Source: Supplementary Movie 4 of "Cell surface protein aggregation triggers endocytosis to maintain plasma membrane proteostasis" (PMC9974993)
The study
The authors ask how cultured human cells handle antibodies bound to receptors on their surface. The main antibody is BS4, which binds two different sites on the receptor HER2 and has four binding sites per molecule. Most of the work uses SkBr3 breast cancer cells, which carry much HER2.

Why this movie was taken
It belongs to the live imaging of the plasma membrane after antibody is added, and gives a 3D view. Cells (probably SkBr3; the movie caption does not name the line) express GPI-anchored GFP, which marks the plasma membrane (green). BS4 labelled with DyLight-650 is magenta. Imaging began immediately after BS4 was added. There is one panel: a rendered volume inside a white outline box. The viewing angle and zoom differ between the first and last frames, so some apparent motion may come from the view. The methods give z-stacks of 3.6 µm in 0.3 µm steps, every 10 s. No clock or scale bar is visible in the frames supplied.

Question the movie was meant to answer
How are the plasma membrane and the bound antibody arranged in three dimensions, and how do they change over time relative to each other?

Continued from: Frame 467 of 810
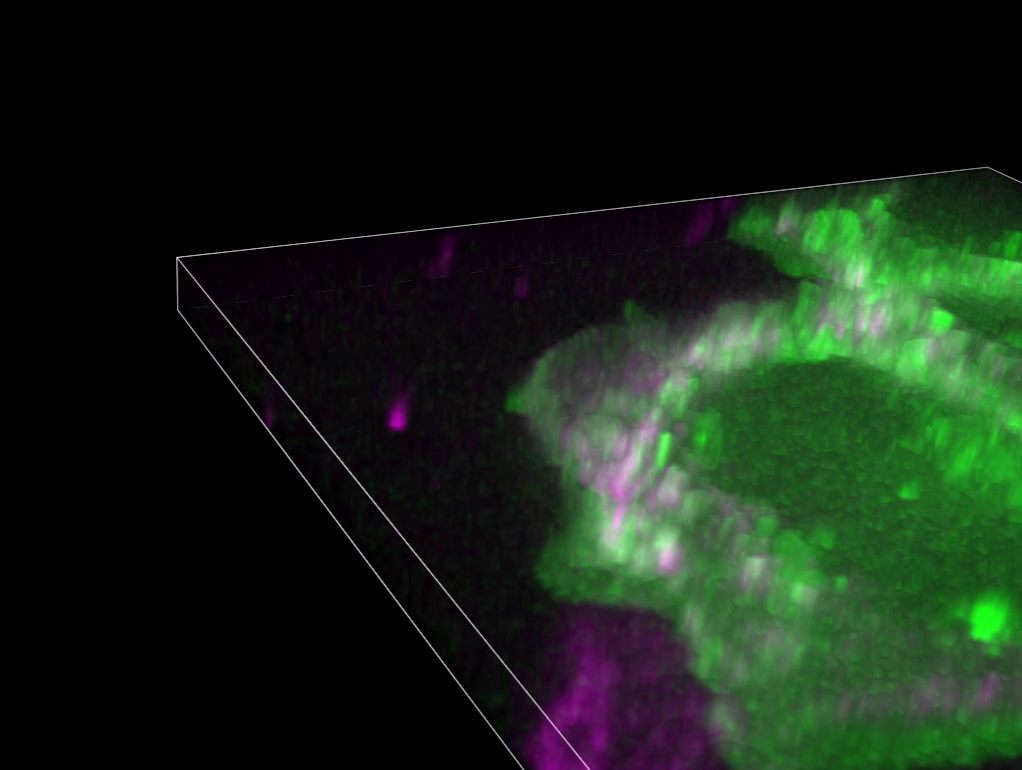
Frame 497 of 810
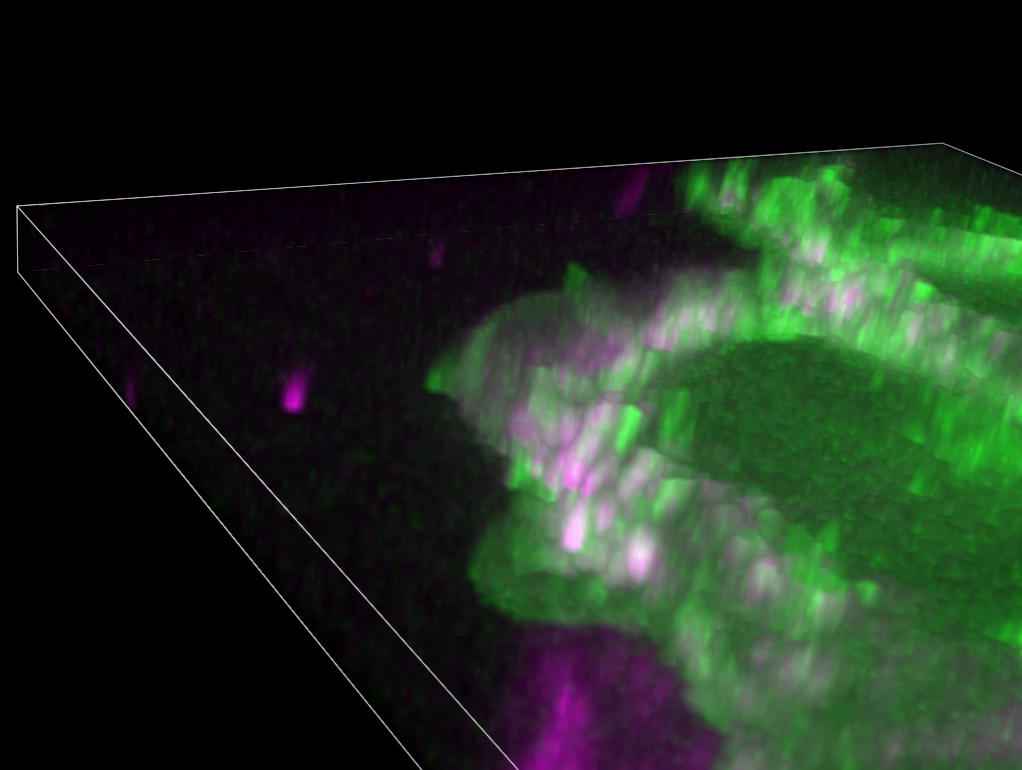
The cells stayed as they were for most of this interval while the view closed in on the folded margin, probably at one held time point. Then the membrane rearranged abruptly as imaging time advanced again. BS4 is now concentrated in brighter, more compact foci along the folds: a streak near the lobe's base has broken up, and two foci below it stand out. Because the foci are also rich in GPI-GFP, BS4-bound HER2 is probably gathered where membrane is folded or stacked, as cross-linking would predict. Ruffles crowding together could give the same overlap.

The GPI-GFP-rich rod thickens and the rounded body beside it fades into a dim column, both still with little BS4, so they behave more like changing folds than stable organelles. A small spike on the lobe grows more distinct, while the lobe and fringe keep their broad outlines. Remodelling is therefore mainly within the folds. The foci still sit in the margin, with no visible passage inward, so uptake remains unshown.

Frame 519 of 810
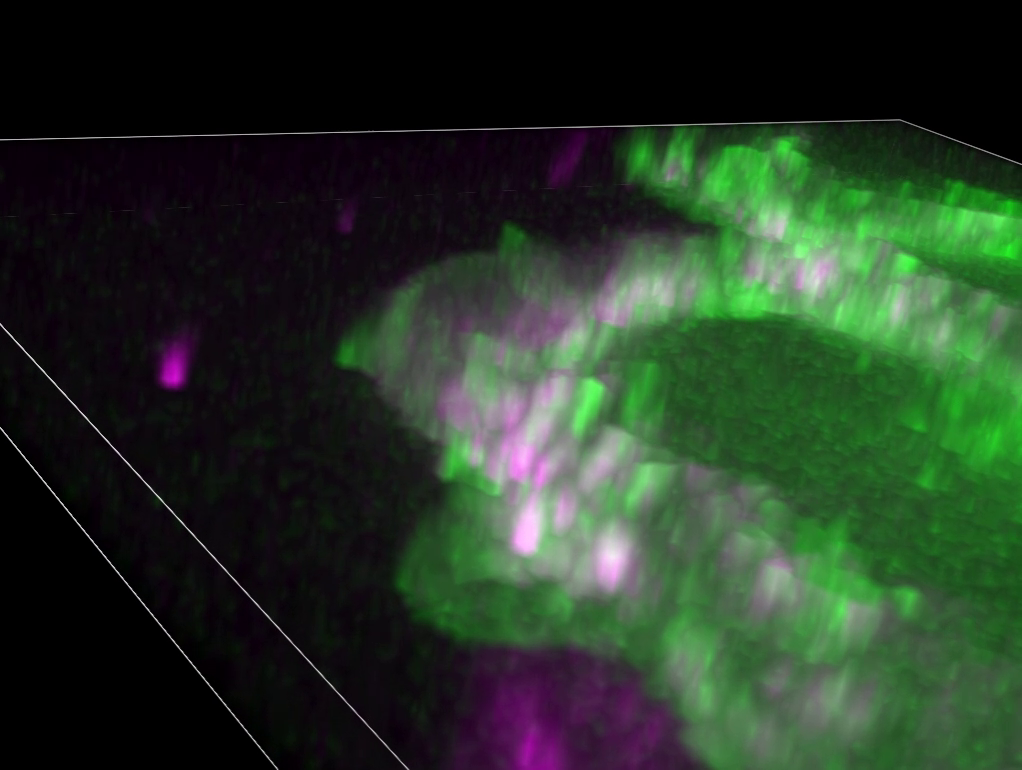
The cells did not visibly remodel. The folds, the BS4 foci, the lobe with its spike and the low fringe all keep their shapes and order as the view closes in, so this is probably one held time point, and it says nothing about how stable the foci are.

The closer view shows that the ratio of BS4 to GPI-GFP varies within the folded margin. The two lowest foci are rich in both, as expected for receptor on stacked membrane. The streaks just above them, and a diffuse patch at the lobe's base, carry BS4 with relatively less GPI-GFP. Extra membrane alone would raise both signals, so local enrichment of BS4-bound HER2 is likely there, whether by cross-linking or because HER2 was already concentrated. The lobe's tip, the fringe's edge and the rod remain GPI-GFP-rich with little BS4. The foci are drawn out along the depth axis, probably by axial blur, so surface folds and shallow endosomes cannot be separated.

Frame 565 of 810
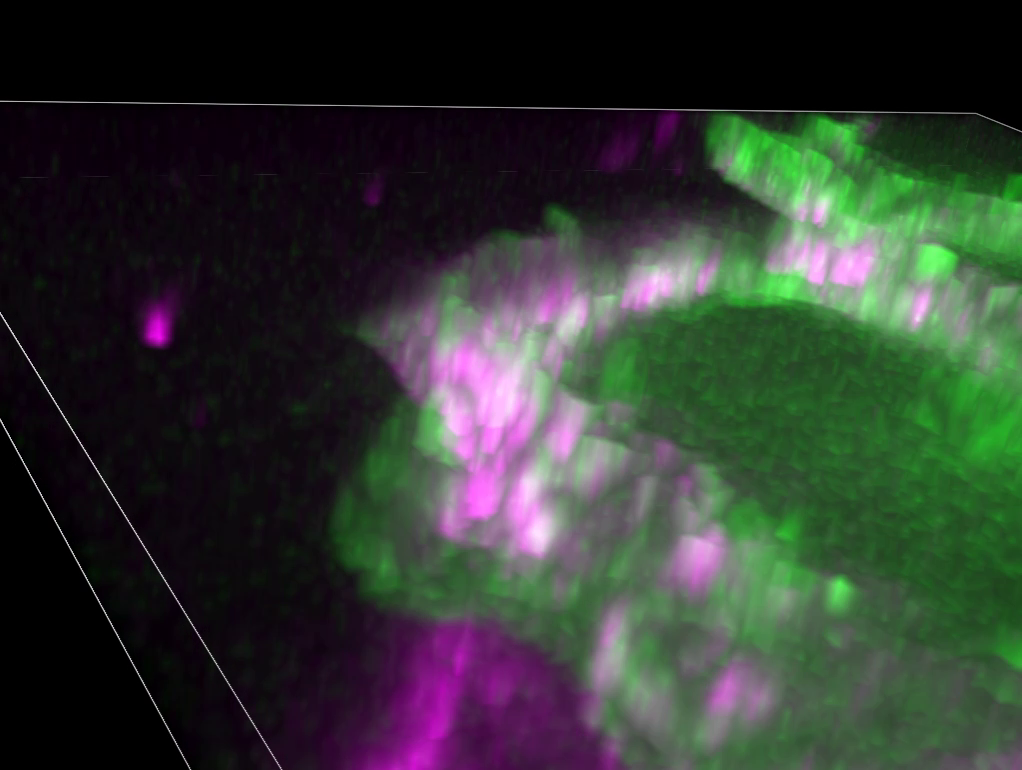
The lobe is collapsing inward and BS4 is concentrating where it folds back. In three steps, about 30 seconds, the lobe loses its GPI-GFP-rich tip and narrows to a faint point, while separate BS4 streaks at its base merge into one mass. A flat companion view of this cell resolves the event: the lamella's edge travels back toward the cell centre, and BS4-laden ridges behind it move inward at about 1.5 to 2 µm per minute. Bound HER2 is thus being carried over the surface with the withdrawing membrane. In other cells, objects bound to the lamellipodial surface travel rearward with actin flow (PMC5299216), a probable engine here.

Label also condenses into clumps along the contact ridge and in folds farther back. One low focus, previously rich in both markers, has become dominated by BS4, whereas its neighbour keeps strong GPI-GFP. Added membrane alone would raise both signals, so the first focus has probably gained BS4-bound HER2, by delivery, cross-linking or further binding. The lower fringe stays much less labelled than the folds, and the oval nearly unlabelled. The rod has disappeared as a distinct structure, supporting a transient fold.

This inward transport is movement along the surface; entry into the cell is still not shown.

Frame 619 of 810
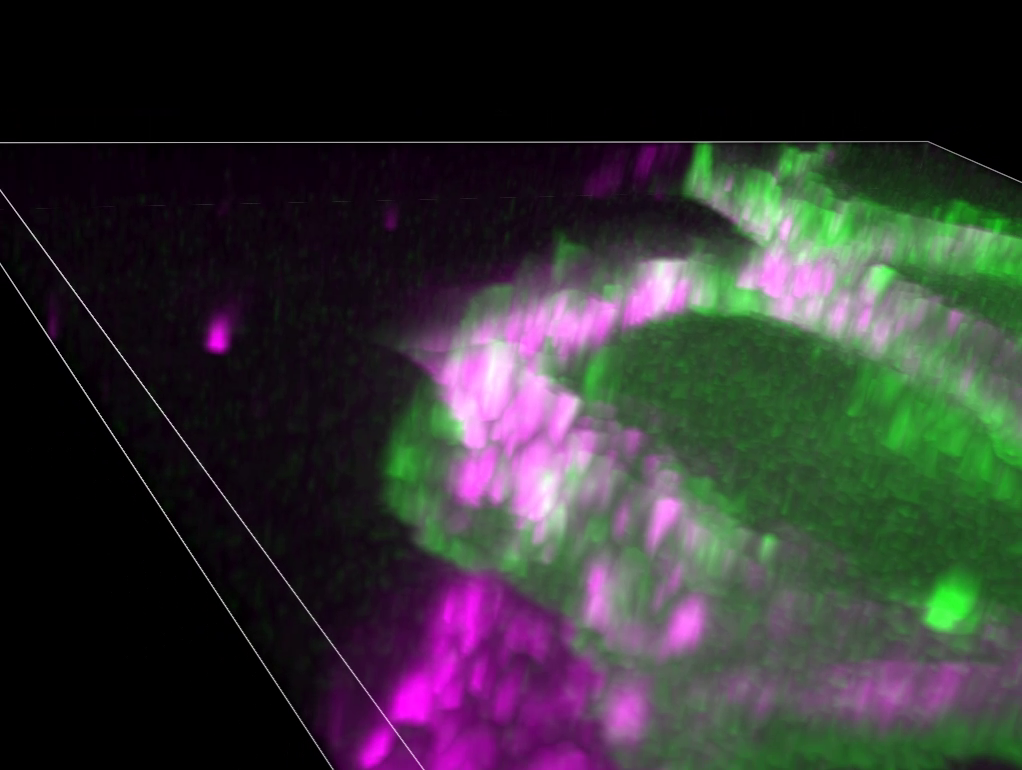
The collapsed lamella has become a dense belt of BS4-bound HER2 around the cell. What was a rounded lobe is now a BS4-rich mass with the lobe's point barely visible, and label strengthens along the folds between it and the neighbour contact, joining patches that were separate. In the flat companion view at this stage, the former lobe edge is a concave, BS4-rich line, and ridges behind it continue moving toward the cell centre. Withdrawal of the lamella therefore helps concentrate the receptor, while cross-linking could help keep it together.

On the contact, antibody first concentrated near the open cleft now also appears farther along the ridge. BS4 probably diffuses into the narrow intercellular gap, although bound receptor moving along the membrane could look similar.

The GFP-negative neighbour's diffuse label resolves into bright clumps, so this patchiness does not require GPI-GFP expression. Without a membrane marker, its folds cannot be excluded.

The lower fringe stays GPI-GFP-rich with less BS4; part of its apparent narrowing comes from the changing view. The persistent GPI-GFP spot returns to view still without obvious BS4, and the oval remains almost unlabelled. Bound HER2 has been carried inward over the surface as far as the folds; transfer into the cell is not shown.

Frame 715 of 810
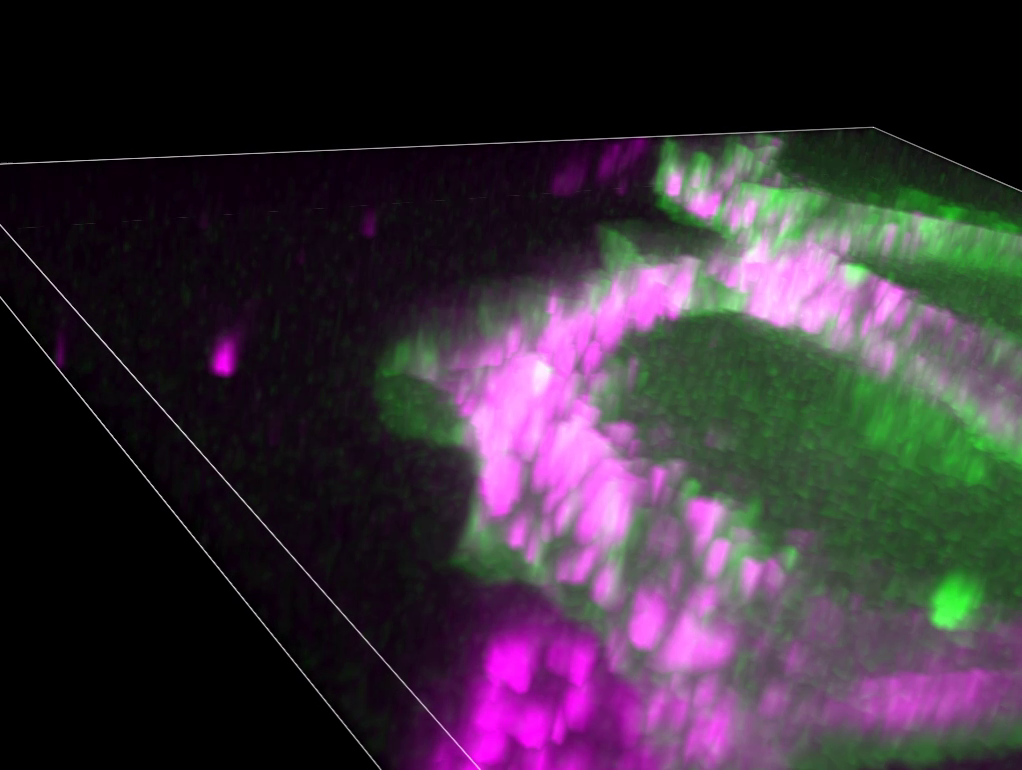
The cell is now pulling in part of its leading edge while BS4-bound HER2 consolidates behind it. The broad lower fringe, rich in GPI-GFP but with less BS4, thins and withdraws along its middle, leaving a rounded flap above and a small pointed one below with a concave edge between them. That shape suggests a margin under tension between remaining adhesions, though neither actin, myosin nor adhesions are marked. The withdrawal is clear before the view shifts, so it is real. Nearer the contact, a rounded flap extends and then sharpens, so protrusion continues locally.

In the folds, BS4 clumps crowd into an almost continuous mass in which antibody increasingly dominates GPI-GFP, favouring HER2 enrichment over membrane stacking alone. In the held view the belt's inner border also advances toward the oval, so the receptor is still moving inward along the cell. Label strengthens at the upper neighbour's end, while the GFP-negative neighbour's clumps become coarser. Cross-linking is not needed to draw the edge in: before any BS4, this cell's edge withdrew and re-extended in the same way.

A few faint BS4 spots lie just inside the oval's border; they could be dorsal clusters or early endosomes, so uptake remains unproven. The persistent GPI-GFP spot still lacks obvious BS4.

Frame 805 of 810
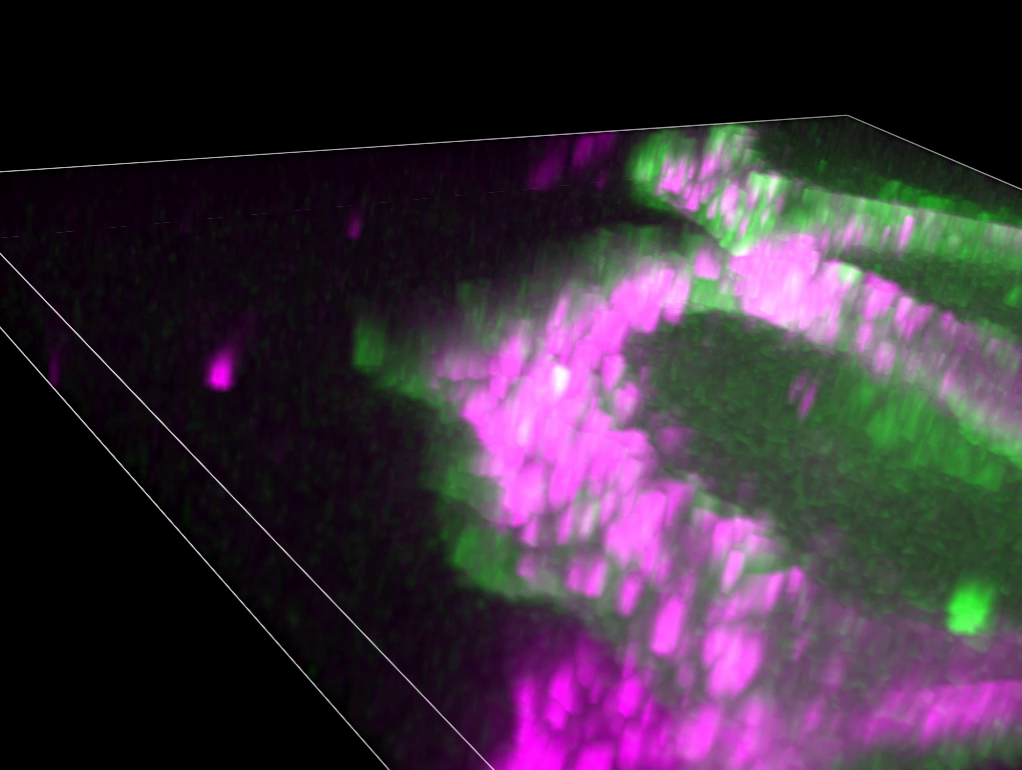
The cell is pushing new membrane out where its edge had just withdrawn, while BS4-bound HER2 packs more tightly behind it. Along the concave stretch, where label had reached almost to the margin, a GPI-GFP-rich, BS4-poor rim grows out, mostly late in the interval. The upper flap meanwhile shrinks to a small tab, and the flap near the contact broadens and dims. This is ordinary lamellar turnover, probably actin-driven, of the kind this cell showed before antibody.

In the folds, neighbouring BS4 clumps join into a broader, nearly continuous mass. In the flat companion view, the new lamella carries less BS4 per GPI-GFP than the first lobe did about three minutes earlier, although the cell as a whole now carries more. Bound HER2 is therefore held in the folds rather than spreading back, as expected if cross-linked; a related tetravalent HER2 antibody nearly abolishes receptor mobility (PMC8213836). BS4 also grows denser at the upper neighbour's end.

A BS4 spot with little matching GPI-GFP appears within the oval, lies in a different place at each step in a held view, and is joined by a second. That argues against a settled aggregate and favours mobile vesicles, though the spots may not be the same object each time and no marker shows they are inside. The persistent GPI-GFP spot still lacks obvious BS4.

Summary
HER2-bearing cancer cells, probably SkBr3, keep much of their membrane folded at margins and contacts, and a withdrawing lamella gathers BS4 there. The frames carry no clock. Frames 1-249 probably show one time point, just after BS4 addition, from several angles: GPI-GFP outlines tall contact ridges, ruffles, a thin fringe and a dim oval, probably over the nucleus, with no discernible antibody. Height coding puts crests and contacts near the top of the stack. From 249 on, time advances in ten-second stacks, reaching a little over five minutes by 805; a companion recording of the same cell that has a clock agrees.

By frame 355, BS4 labels the folds, contacts and an advancing lobe together. The lobe then withdraws (355-467) and collapses (535-609), carrying bound receptor inward while streaks and foci merge into a belt. By 715 the lower fringe has also withdrawn, and by 805 a BS4-poor rim has regrown before a nearly continuous BS4 mass. Lamellar motion probably sweeps HER2 together, and four-site BS4 probably holds it there.

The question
The movie answers this largely. GPI-GFP covers the whole surface; BS4 at first follows it over lobe, folds and contacts, sparing the oval (355-467). The two then diverge: BS4 increasingly dominates the folds (565-805), and the new lamella stays poor in it. In the flat companion view, BS4 ridges move inward with the membrane at about 1.5-2 µm per minute, so transport adds to continuing binding.

BS4 is not needed to set the membrane moving. The companion recording shows this cell's edge protruding and withdrawing before antibody, with changes of similar size per ten seconds. It does not exclude subtler effects. Uptake is not proven: BS4 spots change place within the oval late on (775-805), but nothing marks them as internal. Axial blur, a shallow stack and moving views prevent folds being separated from shallow endosomes.

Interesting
1. Fresh lamella carries less BS4 per GPI-GFP than the first lobe did about three minutes earlier, though total label has risen. HER2 may be held in folds by cross-linking, or new membrane may lack it. Fairly sure of the pattern. Test: label HER2 with a monovalent Fab, compare it with BS4, and perturb actin.

2. A bright GPI-GFP spot persists whenever in view, without obvious BS4. In the companion recording it appears within about 40 seconds, well before antibody, which makes a pre-existing Golgi unlikely. It could be a compartment formed before BS4 came, or a closed membrane fold antibody cannot reach. Confident it persists, unsure of its identity. Test: Golgi and endosome markers, plus a membrane-impermeant anti-GFP nanobody to show surface exposure.

3. BS4 on the contact is first strong near the open cleft and later extends along the ridge (519, 619, 805). Slow entry into the intercellular gap, or receptor moving within the membrane, could explain this. Low to moderate confidence, as views change. Test: compare BS4 with a small Fab, and photobleach labelled receptor along the contact after washing out free antibody.

